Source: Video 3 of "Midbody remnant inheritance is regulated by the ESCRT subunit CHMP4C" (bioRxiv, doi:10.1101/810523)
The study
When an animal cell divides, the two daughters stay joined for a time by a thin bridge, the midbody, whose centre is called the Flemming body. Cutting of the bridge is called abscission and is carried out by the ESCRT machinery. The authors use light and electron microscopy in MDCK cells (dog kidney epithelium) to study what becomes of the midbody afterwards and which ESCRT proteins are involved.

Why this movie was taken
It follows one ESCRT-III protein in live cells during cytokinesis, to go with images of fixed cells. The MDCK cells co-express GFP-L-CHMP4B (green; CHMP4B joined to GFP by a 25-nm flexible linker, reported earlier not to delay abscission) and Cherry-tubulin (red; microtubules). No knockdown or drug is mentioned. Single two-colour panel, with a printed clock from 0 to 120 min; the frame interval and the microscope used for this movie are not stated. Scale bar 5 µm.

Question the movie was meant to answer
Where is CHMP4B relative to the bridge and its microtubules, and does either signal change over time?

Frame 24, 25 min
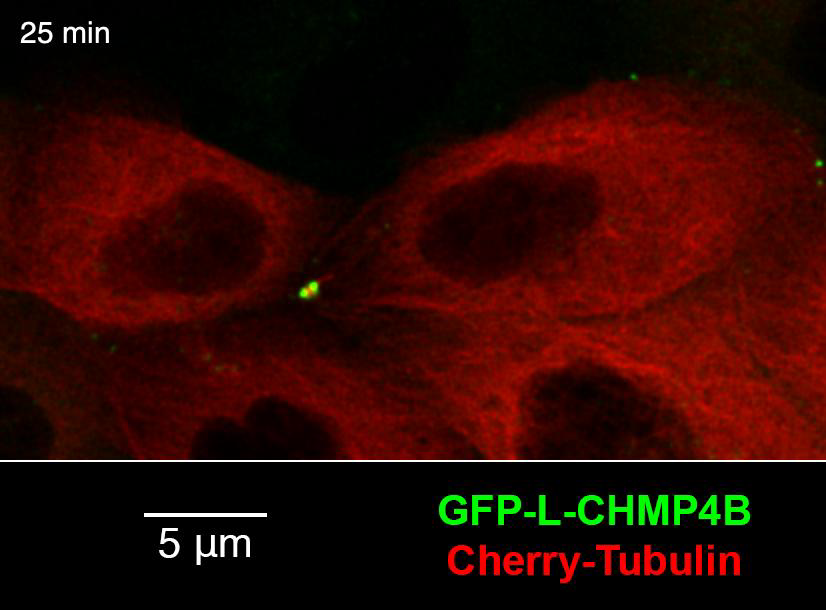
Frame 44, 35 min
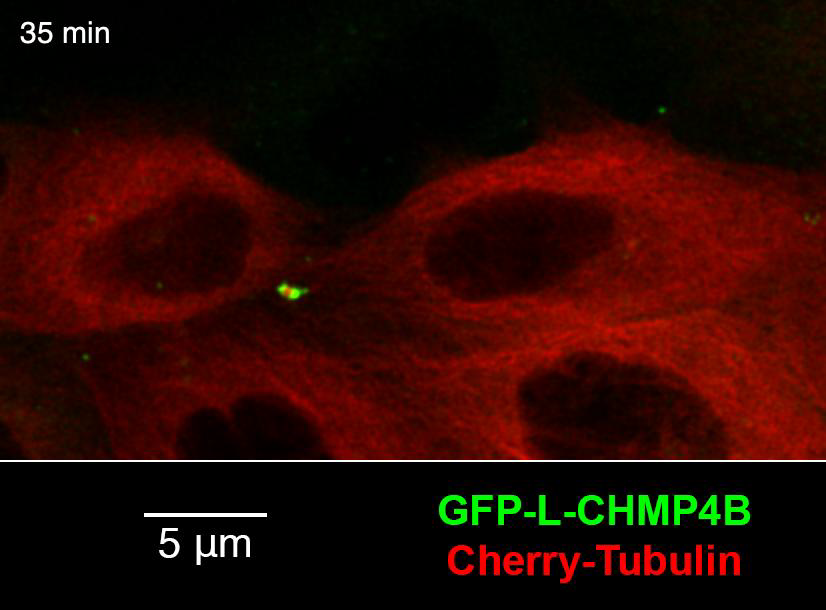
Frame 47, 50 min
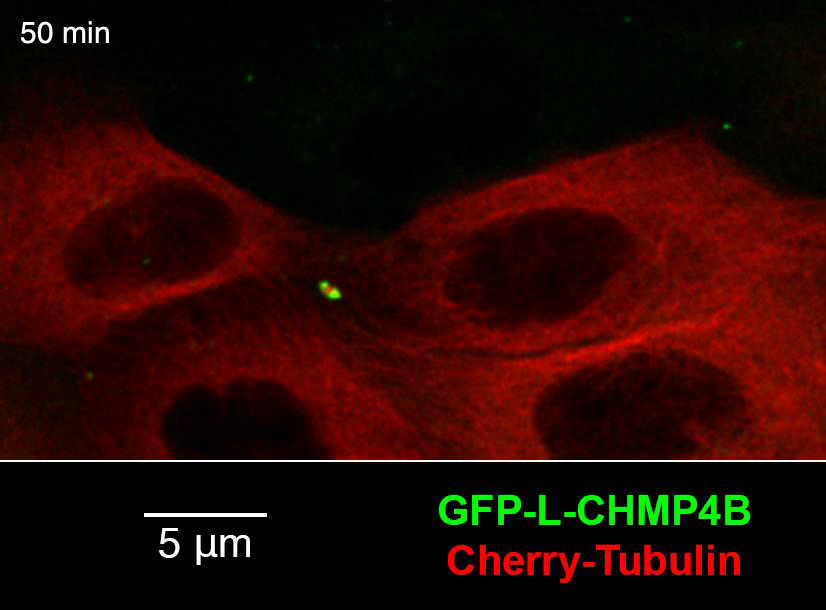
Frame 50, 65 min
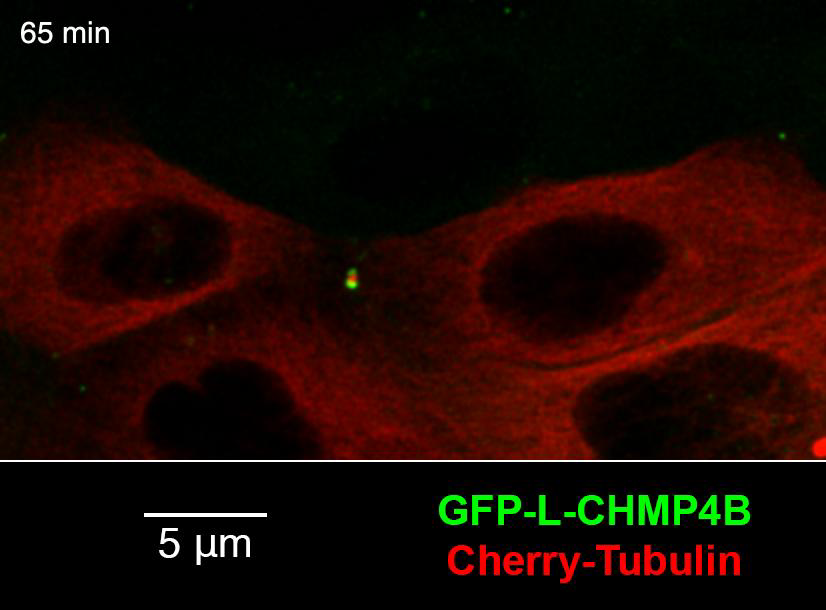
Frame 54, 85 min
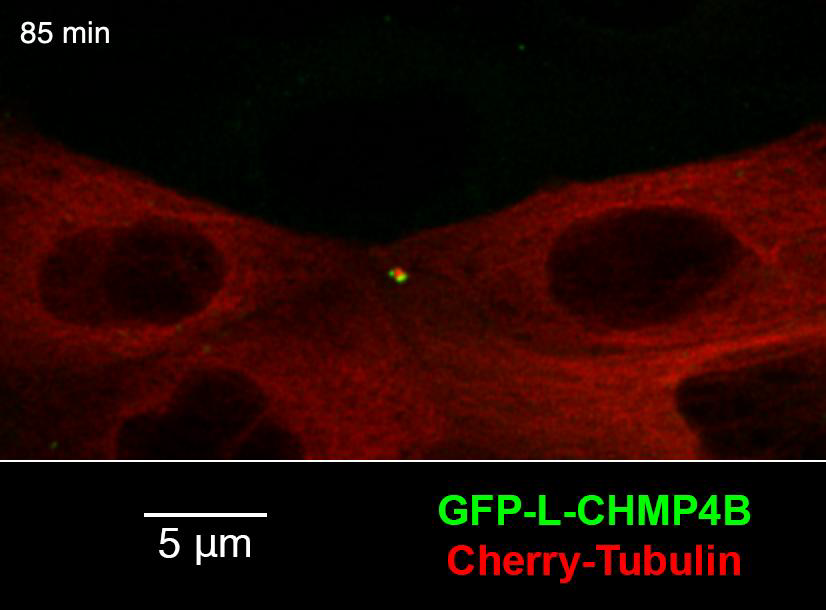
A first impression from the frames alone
A CHMP4B projection grows along the second arm, then withdraws: possibly a stalled or reversed second cut. Seen: at 30 min, when this arm has lost its microtubules, the band tapers toward the right daughter. At 35-40 min it projects about 0.5 µm, and by 50 min it is blunt. The remnant then stays near the daughters instead of drifting off. Known: in other cells an ESCRT-III cone extends toward the cut site. Inference: the arm reached the pre-cut geometry and the polymer was then dismantled, either because cutting succeeded or because it was aborted and left a stalk. An aborted second abscission would be a specific mechanism for one-sided inheritance and would mean that microtubule clearance and cone growth are not sufficient for scission.

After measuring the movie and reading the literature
Scission-protein tip forms on second arm, then shrinks
In one dividing dog-kidney cell pair, after the first side of the bridge was cut, the scission protein CHMP4B showed a small pointed tip on the other side for about 10 minutes and then lost it as about half of the remnant's CHMP4B signal disappeared; the movie cannot show whether that side was cut.

Whether the second arm was cut cannot be tested here: there is no membrane marker, continuity assay, stated 3D stack or second example. Everything below is one remnant in one movie.

When the bridge between two MDCK daughters is cut on one side, this paper argues that the other arm often persists as a stalk holding the midbody remnant. The first reader saw CHMP4B, the membrane-cutting polymer, reach out along that second arm and draw back, and proposed an aborted cut.

The tip is real but small. Five distinct images cover it; the other frames repeat the 30-minute image. The right pool's edge along the axis lies 0.28 µm from its peak at 25 min, 0.53 at 35, 0.37 at 50 and 0.28 at 55. By eye it is a thin thread at 35 and 40 min, and in 2D only those two images exceed the baseline. The excess is 0.1-0.25 µm. Dimming to the 50-minute level does not erase it and pool spacing is stable, but strong dimming combined with blur nearly does erase it, so a focus change remains a serious rival.

The withdrawal is not confined to the second arm. Between 45 and 60 min both pools lose about half their CHMP4B (32,132 to 17,585 and 17,113 to 8,037), while core tubulin is not reduced and other puncta are not halved. This suggests remnant-wide ESCRT remodelling. Against that, the 55-minute image has a red jump and a shifted channel offset, signs of motion or focus. A faint stub and dot at 60 min are too weak to build on.

An aborted cut is therefore undecided. ESCRT loss follows successful scission as naturally as failure, and staying near the daughters fits a stalk or simple adhesion. The paper's majority of connected remnants favours a stalk; its finding that all 16 connected CHMP4B remnants keep an extra pool goes against this one being a typical stalk after 50 min.

The source already shows the second-arm cone (Fig. S4A), cites this movie for it, and warns that microtubule loss is not proof of the second cut. I found no mention of withdrawal. The nearest published behaviour is transient CHMP4B in HeLa cells lacking ALIX, syntenin or syndecan-4, not seen in controls; MDCK abscission helices are already called transient.

Verdict: an ordinary, brief cone whose loss is unreported but ambiguous. Imaging CHMP4B and membrane in 3D every 15-30 s, then bleaching to test continuity, would decide it.

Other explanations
Fate of the arm: (1) second scission, remnant left stuck to the surface, about 30%. For: tip and ESCRT loss together, remnant axis turns from 36 to 81° between 55 and 60 min. Against: the paper's majority of connected remnants; stub at 60 min.
(2) Stalled cut leaving a stalk, about 35%. For: CLEM and CHMP4C results in the paper. Against: extra pool not retained as resolved here.
(3) Remaining 35%: undecidable, including a filament or dot too dim or steep to see.
What made the tip vanish: focus or 3D tilt, about 30%. For: plane or projection not stated for this movie, off-axis tip at 40 min, red jump and channel offset at 55 min, blur plus dimming control nearly erases the tip. Against: stable pool separation, and the tip is already blunt at 50 min when tubulin is unchanged. Adjacent endosome, about 8%: the tip is joined to the pool in both clear images and points to the right, against this. Bleaching or display scaling alone, about 5%: stepwise loss and unhalved puncta speak against it.

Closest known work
Nearest opened: PMC7176721 (passages). HeLa CHMP4B-GFP every 10 min. Same: CHMP4B beside the midbody that disappears. Different: on depletion of ALIX, syntenin or syndecan-4, 'never observed in controls', before the first cut. What is left as new here: one example of a tip disappearing on the second arm of a cell without knockdown, fate unknown.
PMC4901327 (passages): MDCK X-ray tomography; helices at abscission sites called transient and thought to disassemble immediately after abscission. No live CHMP4B or second-arm time course in the passages read.
PMC7873843 (passages): same group's review; stalk from the uncleaved arm, CHMP4C delays the second cleavage.
PMC7680848 (passages): review; ESCRT-III spirals shrink and grow with VPS4.
PMC10390626, PMC10445733: abstracts only. Elia 2011 not in the open collection.

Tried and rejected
Checks failed on an import. The first 60-min spot measurement landed on the remnant itself and is discarded for a check. That spot is weak: 8 local maxima of 30 or more in 505 µm² give a few per cent chance per frame nearby, and many frames were looked at. Axial focus could not be tested. A cone before the FIRST cut was looked for on the left arm at 10-20 min and not seen, so at 5-min sampling the movie gives no positive control for 'cone, then cut'. Pool identity after the 55-60 min rotation is inferred from brightness. Field red drops further at 65-70 min (49.8 to 23.2), so later intensities are less comparable. Videos 1, 2, 4 and 5 were not opened (SEM or fixed rotations, or tubulin only).

